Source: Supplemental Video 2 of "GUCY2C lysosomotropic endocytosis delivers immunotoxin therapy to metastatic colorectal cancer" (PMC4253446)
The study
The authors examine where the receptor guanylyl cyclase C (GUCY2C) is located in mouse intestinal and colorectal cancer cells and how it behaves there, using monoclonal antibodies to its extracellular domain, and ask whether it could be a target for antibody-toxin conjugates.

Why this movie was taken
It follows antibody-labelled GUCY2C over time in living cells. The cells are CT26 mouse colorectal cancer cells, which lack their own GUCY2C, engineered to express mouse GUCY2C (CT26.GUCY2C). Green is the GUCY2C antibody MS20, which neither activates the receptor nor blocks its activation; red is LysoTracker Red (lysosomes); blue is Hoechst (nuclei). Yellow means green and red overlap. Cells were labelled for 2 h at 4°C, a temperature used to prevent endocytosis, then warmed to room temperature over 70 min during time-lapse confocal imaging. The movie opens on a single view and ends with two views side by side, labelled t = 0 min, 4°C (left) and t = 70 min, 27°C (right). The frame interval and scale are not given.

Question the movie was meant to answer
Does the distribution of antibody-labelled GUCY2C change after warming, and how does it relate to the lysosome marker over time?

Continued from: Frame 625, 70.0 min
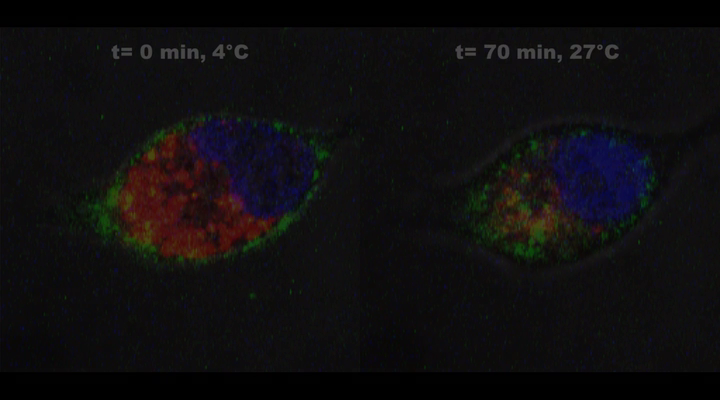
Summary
GUCY2C is a transmembrane receptor, and surface receptors in many cells are taken up without agonist, then recycled or passed through endosomes to lysosomes. MS20 labels receptors exposed at the surface in the cold, so MS20 inside the cell reports receptor that has probably moved inward. At 0 min the receptor formed a nearly continuous rim, densest at the tapered ends, with limited, mostly peripheral overlap with LysoTracker. MS20 inside then rose early, nearly doubling by about 18 min while the rim stayed strong, and was fairly level until about 45 min. Later brightening, to more than twice the start, came mainly as the visible interior shrank, so crowding may explain it. The surface pool also reorganized: between about 30 and 38 min the membrane below the nucleus lost much of its MS20 and did not regain it, while the tapered end gained a dense cap. In the 70 min view, MS20 is shared between a broken rim and cytoplasmic foci, some overlapping LysoTracker. Constitutive endocytosis is the likeliest cause, perhaps helped by antibody cross-linking. In other cells, another GUCY2C antibody also reaches lysosomes after binding [PMC5784926], and for the receptor FGFR1 bivalent antibody fragments are internalized while monovalent ones are not [PMC5540934].

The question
Partly answered. The distribution of labelled GUCY2C does change after warming: total MS20 stays within about a fifth of its starting level while the share well inside the cell rises from roughly a quarter to over 40%, mostly in the first 20 min. Inside, MS20-rich spots line up with LysoTracker-rich organelles far better than chance displacement would give, but overlap remains incomplete, with MS20 at the edge and in puncta carrying little LysoTracker. Some overlap existed at the start, and LysoTracker dims steadily, halving by about 40 min and ending near 30%, so growing yellow overstates delivery. Focus and cell outline also shift, especially after about 37 min. LysoTracker also stains acidic endosomes. The paper's other movie, a mouse colonocyte stained for GUCY2C and Lamp1, shows extensive but incomplete overlap with a true lysosomal marker, but no movement from the surface. One cell without a cold-held control gives neither an uptake rate nor proof of lysosomal degradation.

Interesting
1. Acidic organelles load unevenly: neighbours differ in MS20, and those against the nucleus fill later than the lower cluster, most clearly after about 50 min. Some may receive cargo late or rarely fuse with incoming endosomes. Moderately sure of the unevenness, unsure of the cause. Test with Rab5, Rab7 and LAMP1 markers and tracking in three dimensions.

2. Surface receptor becomes polarized: the tapered end brightens by about half or more from 30 to 40 min as the underside below the nucleus weakens, with no matching rise inside. Antibody-cross-linked receptor may be capping there, or the membrane may be folded or cut differently. Sure of the change in pattern, unsure of its cause. Test with monovalent Fab fragments, a membrane dye, actin inhibition, and an acid wash or surface quench to separate external from internal receptor.

3. The acidic compartment contracts from a broad cluster at 0 min to a ring and then a lower band with separate bodies, mostly after about 22 min, around an organelle-poor juxtanuclear zone present from the start. Microtubules regrowing after cold might drive this, and the zone might hold the centrosome and Golgi. This is speculative, since focus and dye loss contribute. Test with tubulin, centrosome and Golgi markers, nocodazole and a cold-held control.

